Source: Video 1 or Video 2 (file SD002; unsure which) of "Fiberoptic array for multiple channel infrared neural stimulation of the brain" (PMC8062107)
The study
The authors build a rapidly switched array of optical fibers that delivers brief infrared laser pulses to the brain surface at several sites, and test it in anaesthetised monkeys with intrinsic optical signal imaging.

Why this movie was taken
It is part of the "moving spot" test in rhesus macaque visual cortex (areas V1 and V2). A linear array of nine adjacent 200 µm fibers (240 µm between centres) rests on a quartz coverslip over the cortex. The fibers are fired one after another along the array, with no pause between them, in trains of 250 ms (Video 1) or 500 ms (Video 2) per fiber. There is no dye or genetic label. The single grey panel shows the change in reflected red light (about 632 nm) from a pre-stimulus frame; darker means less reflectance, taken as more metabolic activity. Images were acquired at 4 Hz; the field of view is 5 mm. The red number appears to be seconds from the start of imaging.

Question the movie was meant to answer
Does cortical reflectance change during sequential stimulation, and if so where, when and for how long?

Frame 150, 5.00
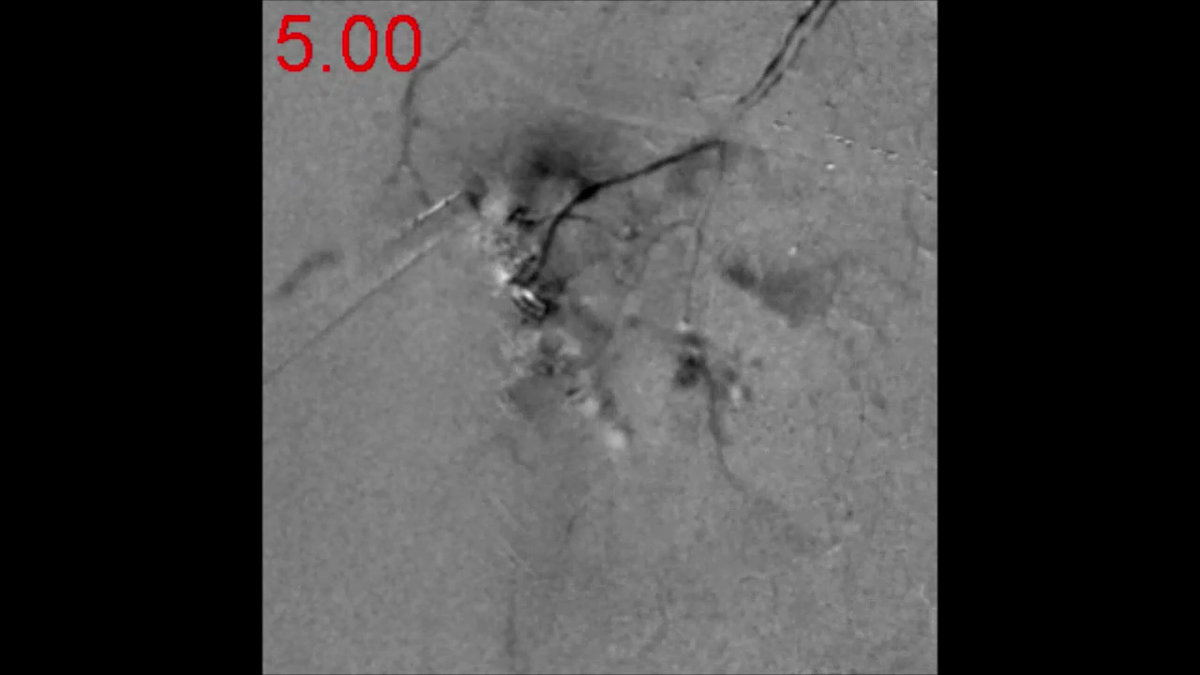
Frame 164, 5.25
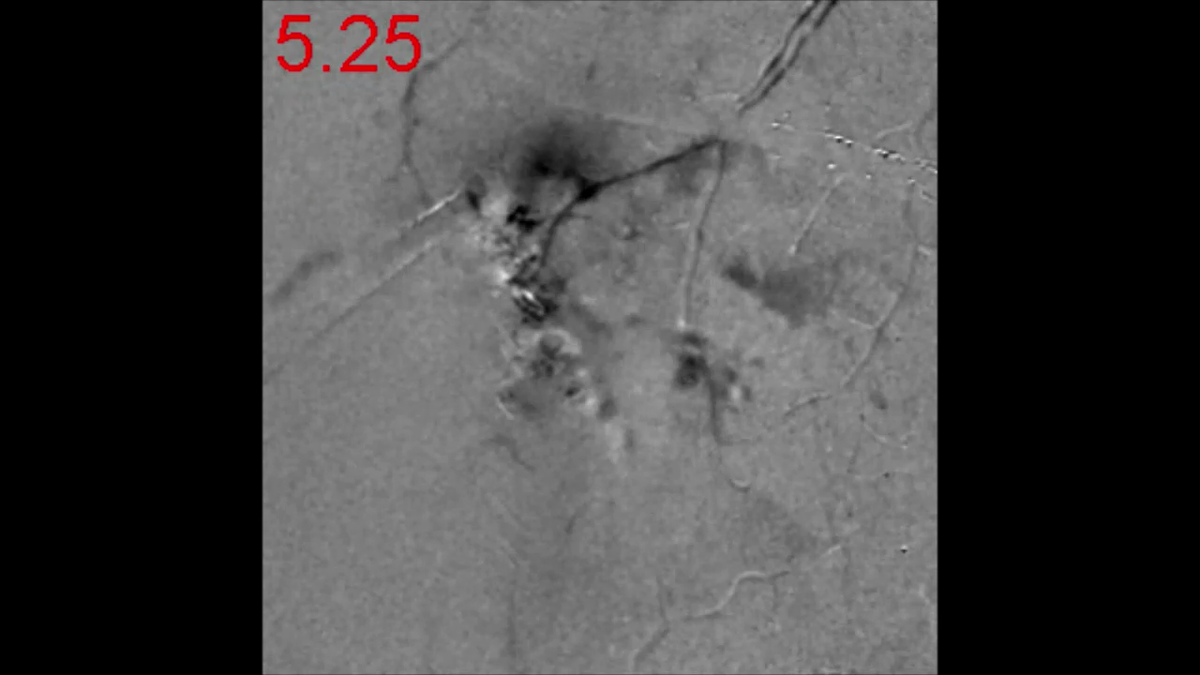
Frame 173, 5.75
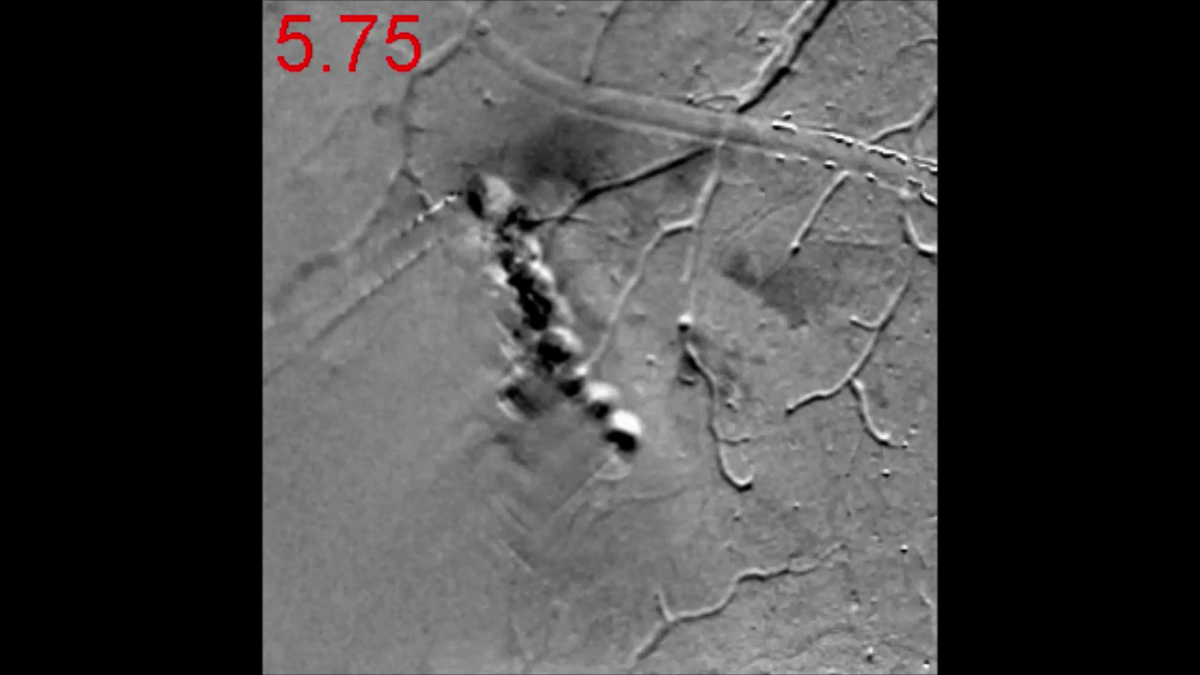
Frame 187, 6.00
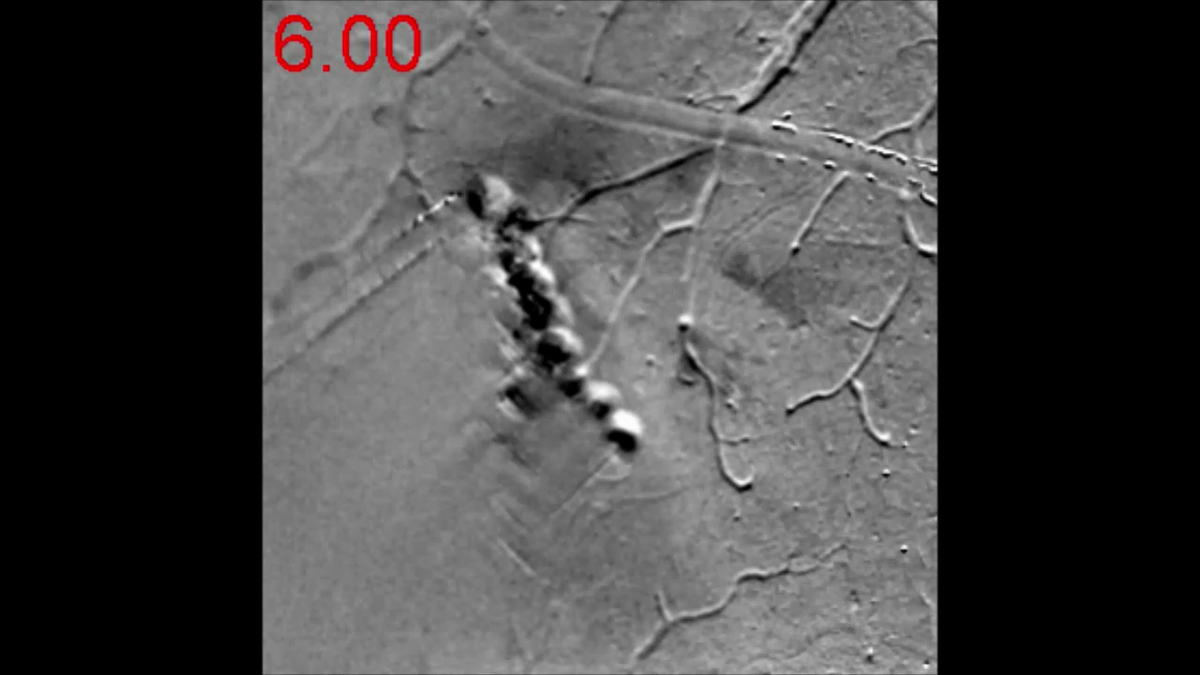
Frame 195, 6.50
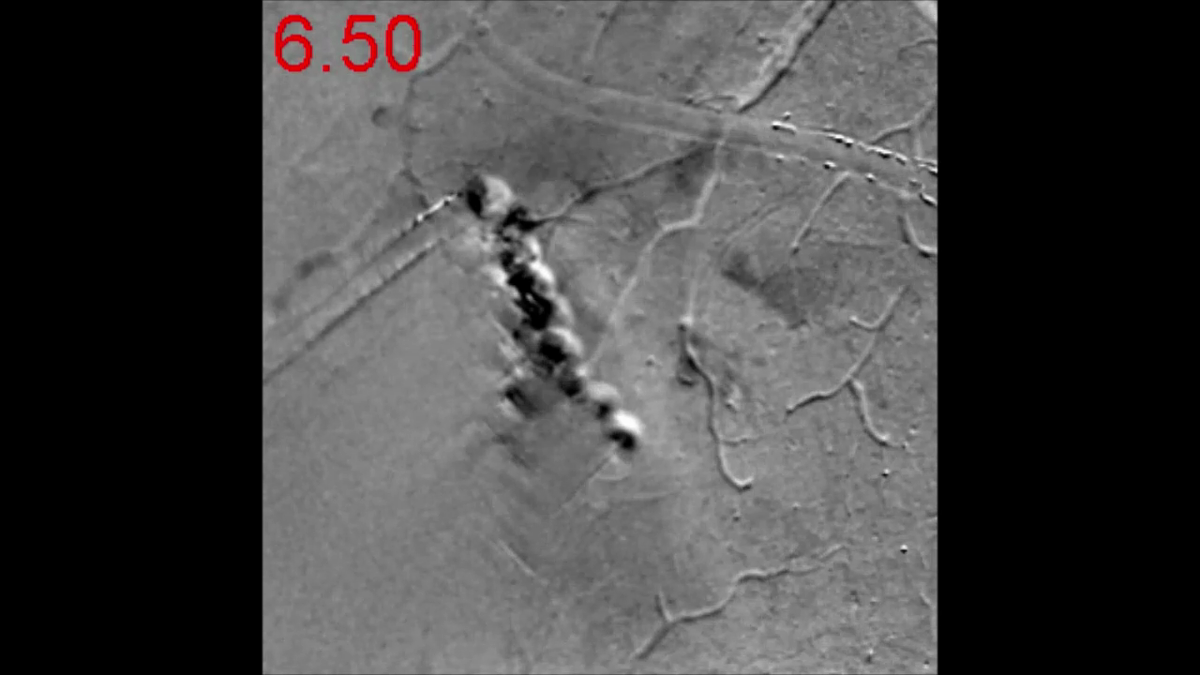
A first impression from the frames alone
One pial vessel switches which of its two tributaries is dark as the stimulated site moves on. At 3.00 to 4.00 the root from the upper-middle fibers is black and the side twig from the top fibers is light or faint. From 5.50 the pattern reverses: the twig to the top end is dark, the root has nearly disappeared, and the shared trunk beyond the fork stays dark. At similar movement phases (0.50, 3.00, 5.75) the twig goes light, light, dark and the root goes light, dark, faint, so the reversal does not simply follow the breathing cycle. Venules drain local capillary beds. My inference is that the two tributaries drain separate, sequentially activated patches of about 0.2 to 0.5 mm, so the moving stimulus maps drainage territories. The notes saw the root pale but did not report the twig turning dark. The twig and root have different orientations, and the array drifts late in the movie, so a changed direction of shift remains an alternative.

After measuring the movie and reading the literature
A brain-surface vein changes its dark branch
As laser stimulation moves across monkey visual cortex, one branch of a small surface vessel darkens and then fades while the vessel just past its fork stays dark, probably because blood from the next stimulated patch takes over, although which branch brings it is not settled.

Nothing here can identify veins, measure flow or oxygen, or reverse the firing order, and there is no laser-off movie. The evidence is one vessel fork seen in two movies of the same field.

When a patch of cortex works, blood there loses oxygen and looks darker in red light, then leaves through surface veins. Nine fibers walk the active patch along the cortex. The first reader reported that a dark vessel root paled while a side twig darkened and the shared trunk stayed dark.

The movie has 27 distinct images, with motion that gives every vessel black and white edges. I removed motion estimated far from the array and compared raw frames.

In the 500 ms movie the main part holds. The root is darkest at 4.25 s and has recovered by 6.50 s. Between 4.25 and 5.50 s points below the fork recover by 37 to 66 grey levels, while points just past it change by only 6 to 10. The step lies at the fork, in corrected and raw data. My earlier claim that it lay farther on was a binning error.

The twig also darkens against its flanks, in 2 of 2 movies: by 23 and 32 levels, just beyond and clearly beyond the 1% limits from nearby segments (21 and 20). But a similarly oriented thin line across the root, used as a motion control, changes by 20 in the 500 ms movie and is flat in the 250 ms movie. Next to the fork the twig's contrast is small. So the twig is supported but not secure.

A second branch, from the patch at the array's top end, joins slightly farther along. It darkens strongly, but so does the tissue around it; its own excess is within the null. It may contribute.

The faster movie is a weak repeat. The vessel past the fork is darkest later than the lower root, yet root contrast hardly changes. Only one of three delay measures shortens with the faster sweep, and another branch does not keep its order.

Successive venous drainage of neighbouring patches remains the best explanation, at about 60%, but the mechanism is inferred. Motion and tissue darkening explain part of the picture.

Figure 4(a) shows a dark root and later a dark upper branch and trunk; the text and plots never mention it. Drainage into pial veins is well known, so this is at most a small new example.

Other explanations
1. Image shift shading the vessels. For: all vessels emboss; the control line shows the twig's change in SD002. Against: the step at the fork survives in raw and corrected data, and the control is flat in SD001. About 15% for the whole handover; about 40% as main cause of the twig's black look at 5.75-6.50 s.

2. Darkening of surrounding tissue or the array end seen through the branches. For: the feeder's flanks darken almost as much as it does (-75/-63 against -107 at 5.50), and the twig is darkest at its array end. The paper suspects nonspecific thermal effects at highest irradiance. Against: twig contrast exceeds flanks in 2 of 2. About 15% overall; about 60% for the feeder.

3. Arteriolar dilation travelling with the stimulus. For: vessel identity unknown; pial arteries darken after 2 s in PMC7741035. Against: darkness follows local patches into a converging trunk. About 10-15%.

4. Direct laser heating of blood. For: infrared is absorbed by water. Against: trunk away from the fibers darkens. Not excluded near the array; about 5%.

5. The twig crosses the root without joining it. For: it lines up with a thin line beyond the root. Against: the step is exactly where they meet. Open.

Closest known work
Nearest opened: PMC7741035 (passages), a review of optical imaging and fMRI. Same: active tissue gains deoxyhaemoglobin early and drainage then spreads into pial veins. Differs: no moving point stimulus or tributary-by-tributary order, and its pial veins become more oxygenated, whereas these vessels darken. What is left as new is only one example of a change in which branch is dark at one fork.

PMC11297274 (passages): sequential infrared array stimulation in cat; in the passages read, vessels are only maps. PMC11931294 (passages): vein time courses during mouse locomotion. PMC6478906 (passages): vessels as landmarks. PMC8270975: no match for vein words. Ten title/abstract searches found no match; older optical imaging is poorly covered.

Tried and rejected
Withdrawn from my first version: (a) that darkness starts 0.2 mm past the twig fork; I had misplaced the bins, and the step is at the fork; (b) that the twig equals its surroundings; one flank was contaminated by the root; (c) that the upper feeder is the proven second tributary; its excess over flanks is inside the null; (d) that lag scales with sweep speed; only 1 of 3 measures does.

Also rejected: wide cross-vessel integration near the array, a strict middle-root-feeder order in both movies, and streams within the trunk (about 1 px shift).

